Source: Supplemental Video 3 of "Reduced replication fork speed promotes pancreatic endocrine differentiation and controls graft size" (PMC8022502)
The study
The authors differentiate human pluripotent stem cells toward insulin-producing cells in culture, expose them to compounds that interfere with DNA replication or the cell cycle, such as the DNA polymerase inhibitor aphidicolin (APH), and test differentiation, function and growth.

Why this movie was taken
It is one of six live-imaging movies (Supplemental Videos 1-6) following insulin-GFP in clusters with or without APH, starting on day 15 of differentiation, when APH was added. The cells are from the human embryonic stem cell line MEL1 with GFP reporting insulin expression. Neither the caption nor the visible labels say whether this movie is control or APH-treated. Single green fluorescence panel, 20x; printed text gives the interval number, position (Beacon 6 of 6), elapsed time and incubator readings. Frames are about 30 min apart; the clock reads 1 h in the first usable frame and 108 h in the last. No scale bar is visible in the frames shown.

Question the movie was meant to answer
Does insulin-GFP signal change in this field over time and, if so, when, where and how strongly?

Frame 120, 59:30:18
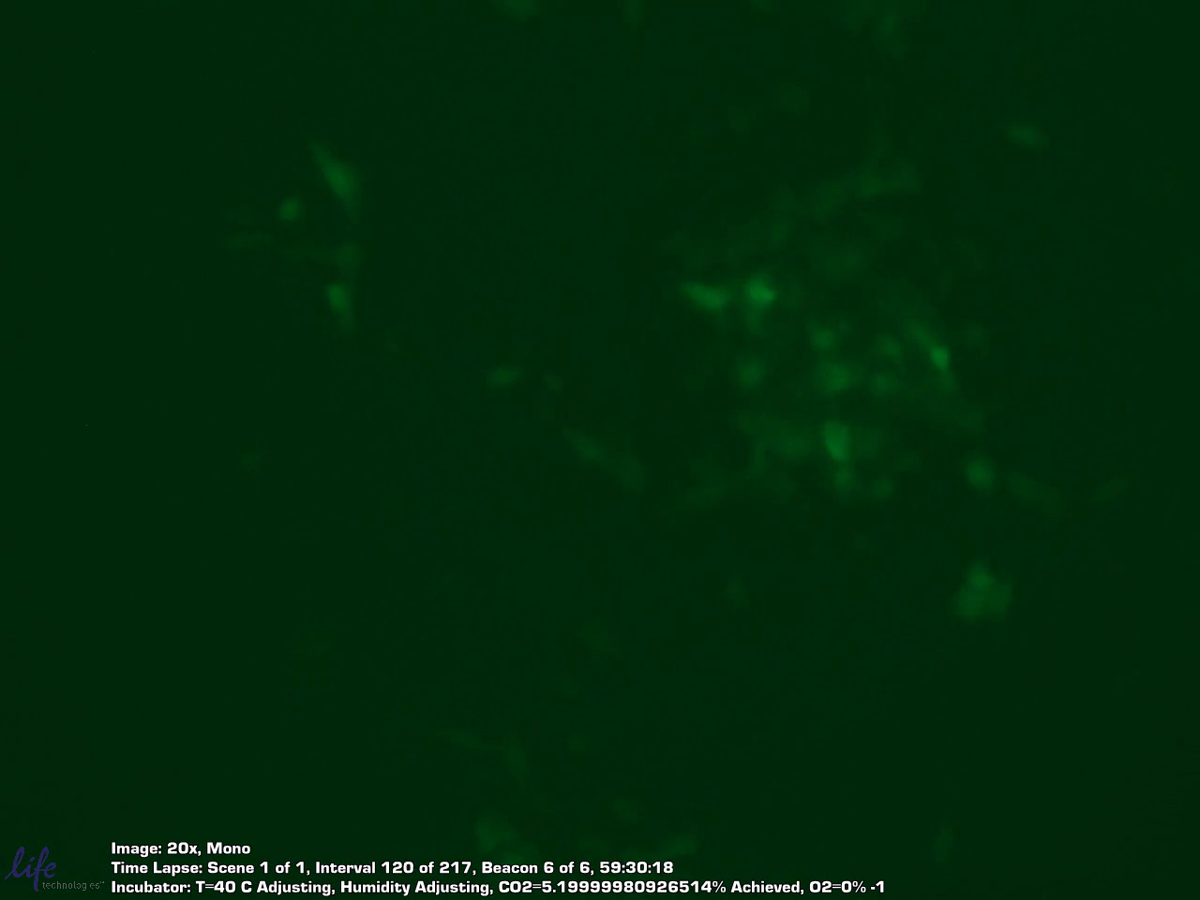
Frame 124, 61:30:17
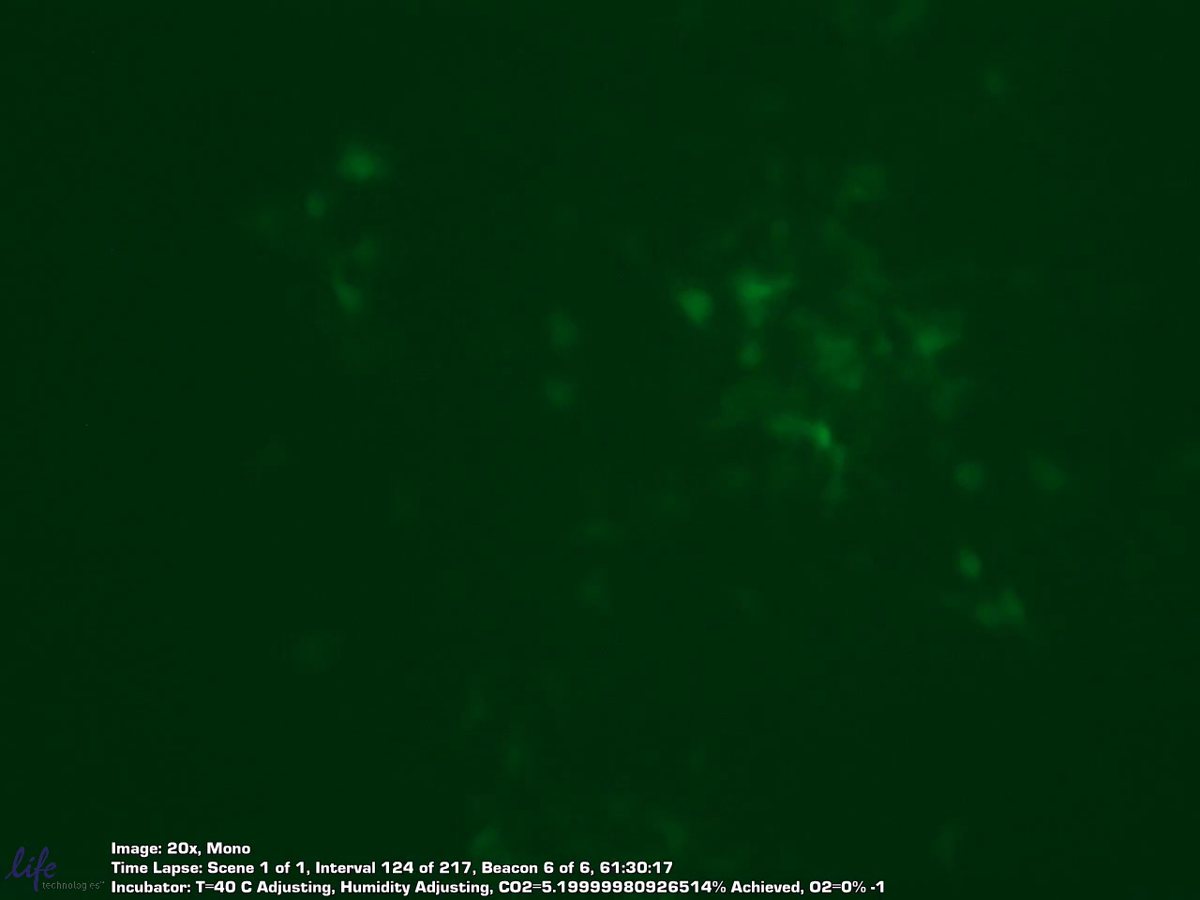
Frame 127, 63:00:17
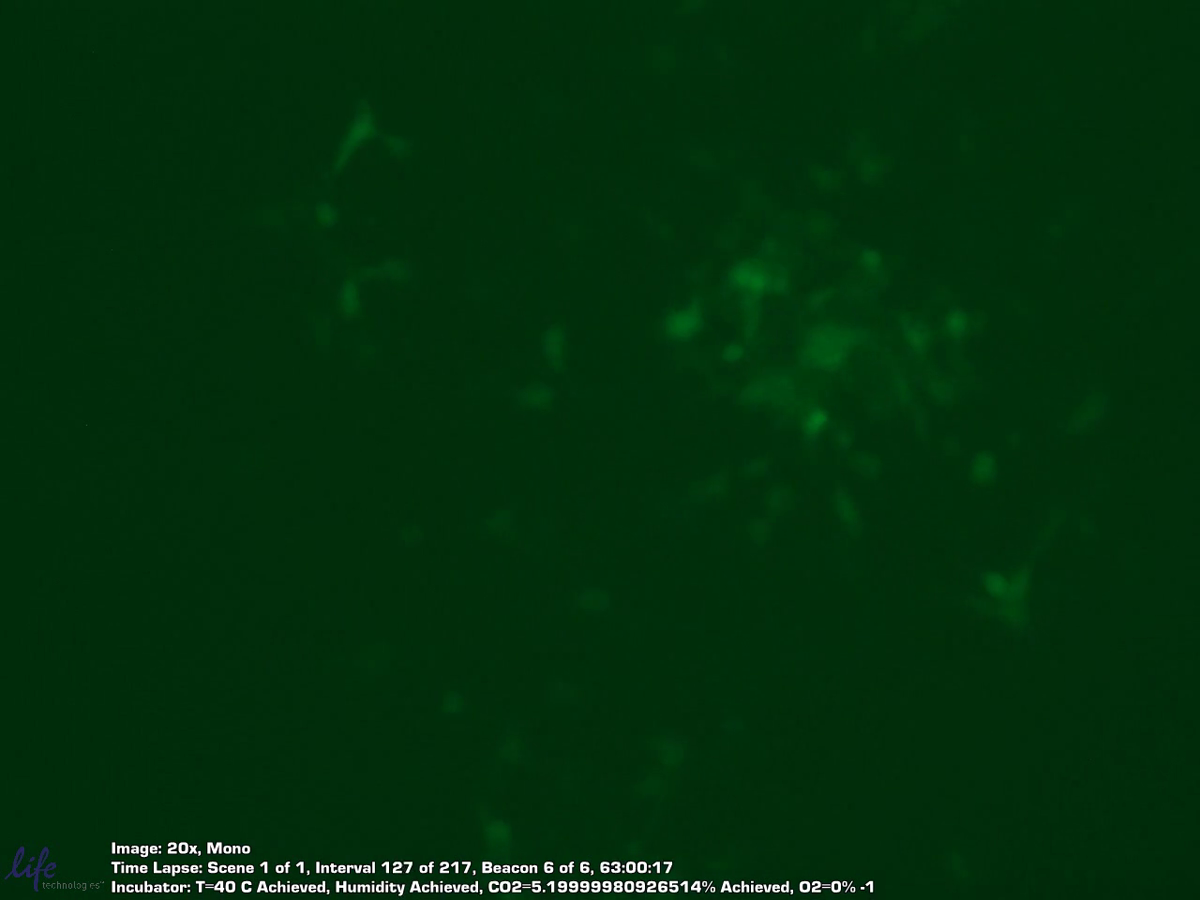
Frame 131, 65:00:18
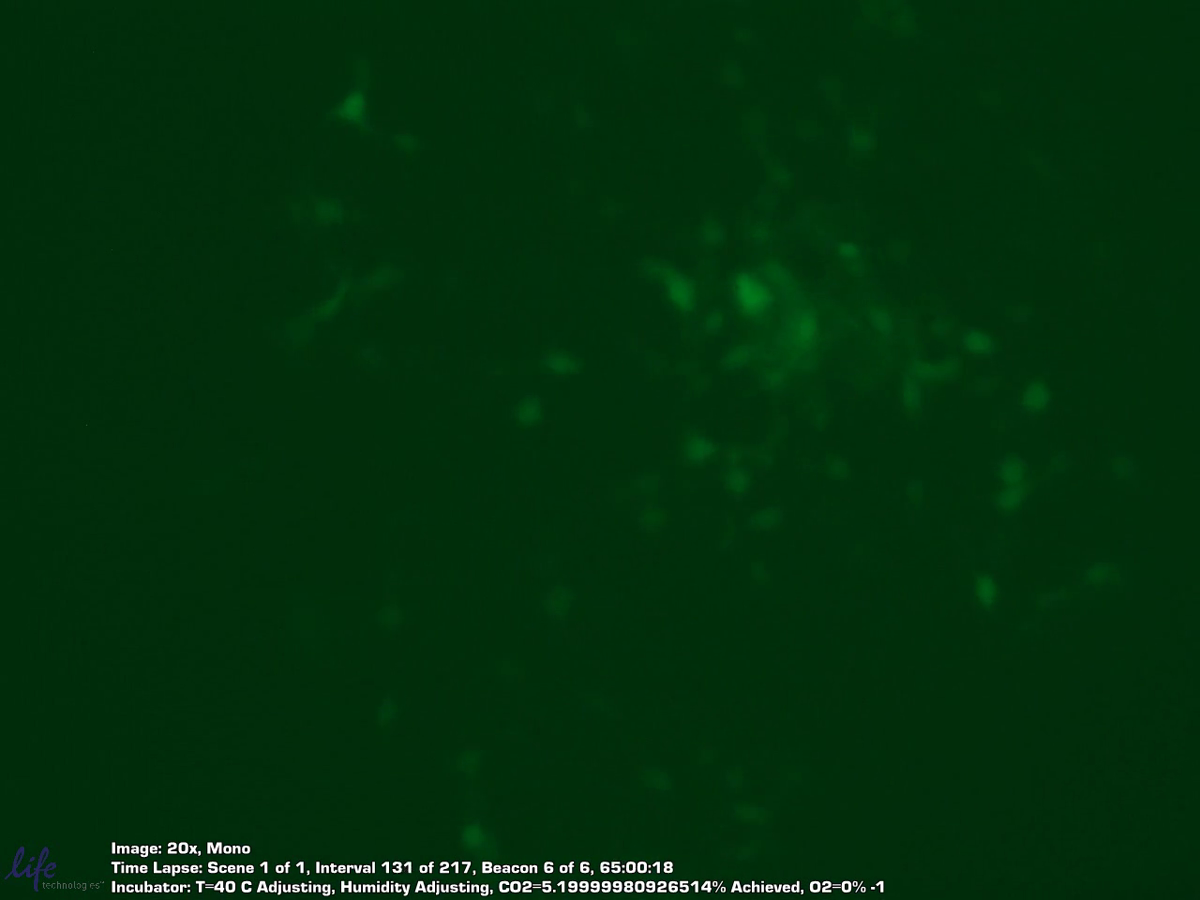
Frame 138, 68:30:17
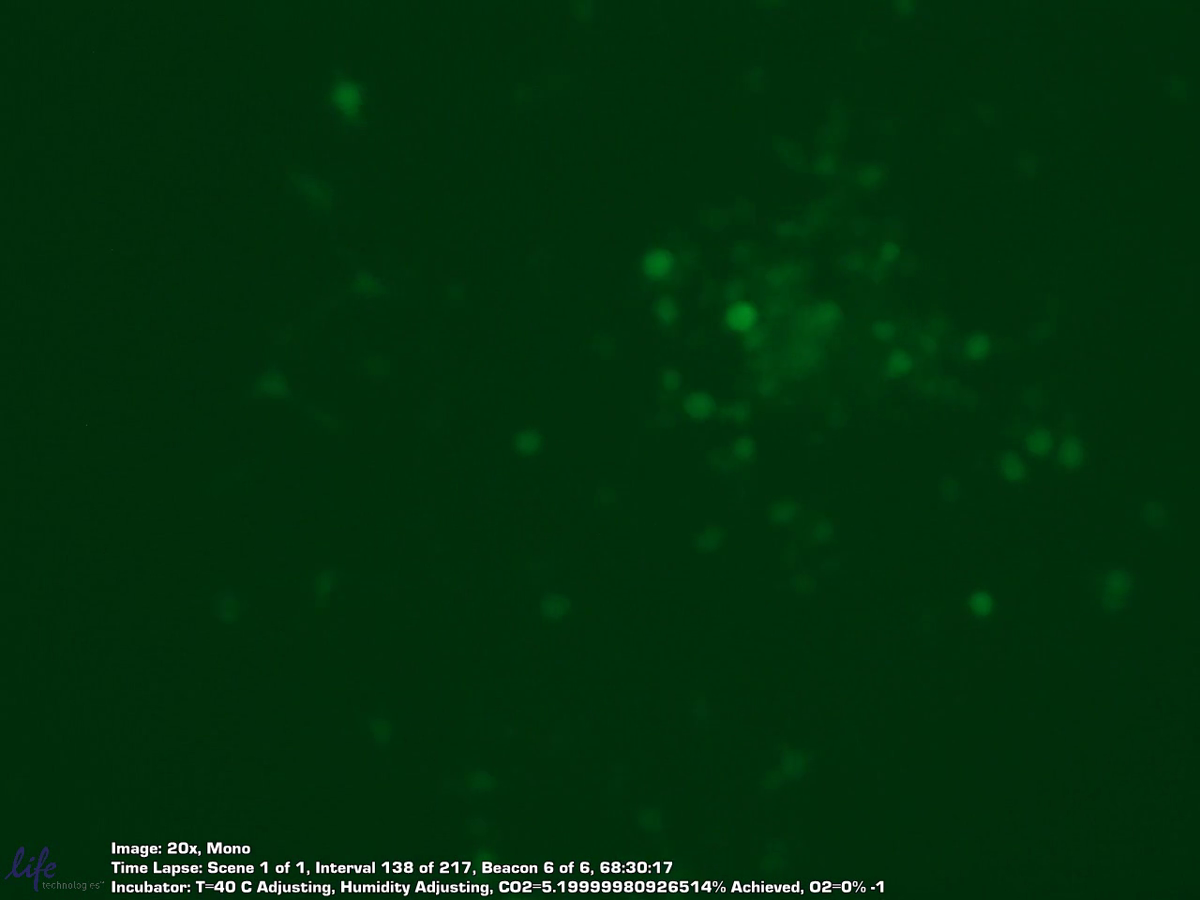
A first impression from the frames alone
Separated cells retract and round up within about 2 h, several hours before the losses start. Seen: at 63-65 h many positive cells are spindle-shaped or branched; by 68 h nearly all peripheral ones are compact discs, including cells far apart. Total signal is still near its peak. The losses begin near 69.5 h. Near-synchrony in cells without contact points to a shared cue such as medium, temperature, light dose or a soluble factor rather than a cell-by-cell program. The notes record similar rounding between 61 and 69 h in the companion fields, after a background step at 61-63.5 h. That rounding causes or predicts death is inference.

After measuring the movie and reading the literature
Dispersed cells round up before a dish-wide collapse
In six movies of insulin-reporter cells from one imaging run, the glowing cells become rounder over about 10 hours or more and then all lose their glow, a late decline that begins near a change in image background and is more likely a culture or imaging problem than a programme of the cells.

Cause first: it is untested. There is no dark well, no logged medium temperature and no second run, and all six movies share one stage.

The change in shape is real. In Video 3, spindle-shaped and three-armed insulin-GFP cells at 61-65 h become compact discs, near the cluster and far from it. Measured the same way, objects are rounder at 70-74 h than at 58-60 h in 6 of 6 movies, and by 67-70 h in 5 of 6, Video 4 being the exception. In Video 3 the spots shrink and brighten, which blur does not produce. In Videos 5 and 6 the spots first enlarge, so lift-off or focus may contribute there.

The timing was overstated. Only 8 of 16 scored cells round inside the claimed window; 3 do so at 56-58 h and 5 at 69-73.5 h, and 8 more tracked cells have no clear transition. The fitted spread is 11-14 h. At 67-70 h, 38% of objects are clearly round, not nearly all. Signal is 90% of peak at 71 h and 50% at 75 h, so rounding begins before loss and overlaps it. A cell's rounding time does not predict its loss beyond what track length gives (0.82 against 0.78).

A shared cue has partial support. The background rises from 60.5-62 h in 6 of 6 movies, and the incubator text, without an 'Achieved' since frame 48, shows it again at 62.5-63 h in 6 of 6. But the background moves 1-2 h before the incubator text, 'Achieved' also occurs early without harm, and the accompanying fall in frame similarity is a clear minimum in only 2 of 6 movies; in Videos 4-6 it continues to fall. Signal halves about 8 h later in Videos 4-6 than in Videos 1-3. I put a run-wide environmental or instrument cause at 55%, with light damage and spent medium or lost ROCK inhibitor at 15% each. The overlay says 40 C and 108 h; the Methods say 37 C and 3 days. The 40 C may be a setpoint.

The paper uses the movies for GFP onset and brightness, and a search of its whole supplement found nothing on the late phase. Onset precedes the event. The nearest paper opened, PMC8718804, already links repeated blue light to altered motility and a model of delayed death. What is left is a description of a late decline in one imaging run: a real event, most likely environmental, of low biological interest.

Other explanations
Cumulative 470/22 light (about 15% as main cause). For: all fields illuminated every 30 min; blue light is known to alter motility and is modelled to cause delayed death. Against: no dose, no dark well; does not predict a background step.
Spent medium or decay of the ROCK inhibitor in the medium (about 15%). For: 10 uM Y-27632 is in the day 13-20 suspension medium; its loss would restore contraction. Against: use or refreshment of that medium in the imaging wells is not stated; no measurement. Fits gradual rounding better than a sharp cue does.
Cell-intrinsic programme (about 8%). For: spread of times between cells and movies. Against: happens in both groups and ends in loss of all GFP.
Focus or display (about 4% for Video 3). Against there: spots shrink and brighten, arms sharp beforehand. But it is not excluded as a contributor in Videos 4-6: median spot area rose or stayed high at 64-66 h (V5 648 to 824, V6 730 to 856 px), as defocus or lift-off would give. 
Aphidicolin toxicity alone (about 3%): all six movies, which include treated and untreated, decline.

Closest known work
Nearest opened: PMC8718804 (opened, passages): GFP-excitation blue light changes PC3 motility in two phases, up then down, with a model of delayed death. Same: repeated blue-light imaging, altered behaviour before decline. Differs: light intensity controlled, cancer line, no rounding time course, no background or incubator event.
PMC11567556 (opened, passages): light-dose series in intestinal organoids; lists blebbing, abnormal motility and death as phototoxic signs. Differs: transcript readout, no rounding time course.
PMC11362064, PMC10858865, PMC9888688: abstracts only, not opened; imaging incubators and Y-27632 effects on contraction.
Left as new: only the description of this late decline in these six published movies. Few searches were made, so absence in print is weak.

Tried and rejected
Two first scripts gave no output and were rewritten (14, 24). Fixed-threshold shape depends on brightness, so half-maximum shape was used. Blur control did not reproduce shrinking spots, though strong blur (sigma 8) does raise the roundness ratio to 0.80. Rounding-versus-loss correlation failed its null (33). The narrow fit for Video 6 (1.0 h, interval to 19.8 h) was not trusted. Background spikes 24 h apart (54, 78, 102 h) suggest a daily room or instrument event; none coincides with rounding. My earlier statement that faster reshaping marks 61-65 h in all wells is withdrawn: it is a clear minimum in 2 of 6.

